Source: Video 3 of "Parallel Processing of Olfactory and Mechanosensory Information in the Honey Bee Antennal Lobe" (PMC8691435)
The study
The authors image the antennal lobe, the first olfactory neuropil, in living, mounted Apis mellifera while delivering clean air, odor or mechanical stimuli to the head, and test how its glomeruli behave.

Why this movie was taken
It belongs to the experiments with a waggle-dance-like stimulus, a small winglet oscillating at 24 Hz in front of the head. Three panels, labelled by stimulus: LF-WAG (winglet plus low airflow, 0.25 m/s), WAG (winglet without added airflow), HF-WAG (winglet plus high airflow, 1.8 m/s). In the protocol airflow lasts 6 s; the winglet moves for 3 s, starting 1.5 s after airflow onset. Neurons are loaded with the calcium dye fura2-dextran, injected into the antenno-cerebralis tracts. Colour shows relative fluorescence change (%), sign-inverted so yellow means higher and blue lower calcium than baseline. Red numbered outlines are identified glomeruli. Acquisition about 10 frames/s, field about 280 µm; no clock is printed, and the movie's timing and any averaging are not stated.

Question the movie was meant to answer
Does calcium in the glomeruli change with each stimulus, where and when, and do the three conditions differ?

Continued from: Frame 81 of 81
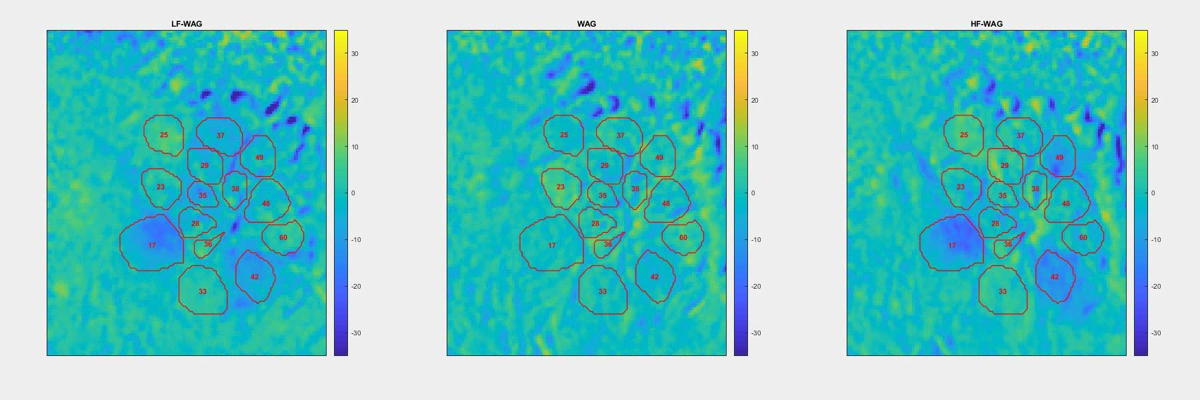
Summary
The antennal lobe relays receptor input through glomeruli to projection neurons, and fura2-dextran mainly reports calcium in those output cells. Times assume 10 frames/s. The lobe rested until air began at about 1 s. Within about 0.4 s, strong air raised calcium in 33 and 48 and lowered it in 42, 23 and 49; weak air acted later and more weakly, and suppressed 37, which strong air excited. Under strong air, 33 and 42 held their responses while 48 partly declined.

The winglet started at about 2.4 s. In still air it raised 48 and 37 to about 15%, 60 to 10% and, slowly, 33 to about 5%, and lowered 42 to -25%. Most of this faded within about a second of its stop at about 5.5 s. In moving air the winglet lifted 23 out of its suppression at both flows, and under weak air also excited 37 and 48 and lifted 49. After it stopped, suppression returned in 23 and, under weak air, in 49, while 33 and 17 overshot their air-alone levels. After air ended at about 7 s, 33 and 42 largely recovered within a second, but 17 stayed low. Receptor drive and GABAergic local inhibition probably produce these opposite signs, but the movie shows neither directly.

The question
Yes: glomerular calcium changes with every stimulus, and the conditions differ. Frames 16 and 25 show air responses before winglet drive could act, strongest in HF-WAG, while WAG is flat. Frames 36 and 46 show the winglet response in WAG: 48, 37 and 60 up, 33 up slightly and late, 42 down. HF-WAG instead holds 33 high and 49 low, and its main winglet effect is the recovery of 23. LF-WAG mixes both patterns. Frames 65 to 81 show recovery.

The study's companion recording with air alone, across the same glomeruli, helps separate the two: there 23 stays suppressed for all 6 s at both flows, and weak air leaves 37 near zero and 49 near -14%. The movie answers where, when and whether they differ clearly for this recording, but only partly in general: animals, averaging and variability are not stated. Odor, humidity or temperature cues are not excluded, and Johnston's organ itself projects to mechanosensory centers outside the glomeruli [PMC6835826].

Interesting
1. Glomerulus 42 is suppressed in all three conditions, to about -25% by the winglet alone and -30% or beyond with air, less than the two would add up to. An earlier honeybee study found calcium decreases small because resting calcium is already low [PMC3825135], so 42 may have high resting activity that it loses whenever air moves, which could reduce its odor signal. The shared drop is clear; its cause is not. Blocking GABA receptors while imaging receptor and projection neurons separately would distinguish local inhibition from reduced input.

2. Suppression in 17 outlasts the air and deepens in HF-WAG (frames 75 to 81), while 42 recovers. It also deepens after strong air alone, so the winglet is not required. This suggests a separate, slow or offset-driven inhibition; in a moth antennal-lobe model, slow inhibition keeps projection neurons hyperpolarized for about 1 s after a stimulus [PMC8529024]. I am fairly sure of the difference, less of the cause. Longer recordings with varied air duration and a movement reference would test it.

3. Winglet drive counteracts air responses: 23 recovers early in the winglet period and dips again afterwards at both flows, while it stays suppressed under air alone. A companion recording with 4 Hz and 24 Hz winglets shows recovery of 23 and excitation of 37 at both frequencies, so this effect may report moving air near the head more than the dance frequency. I am fairly confident of the interaction in this preparation, but not of its mechanism or use. Shifted winglet onset, a range of frequencies and a scent-free or shielded winglet would test it.

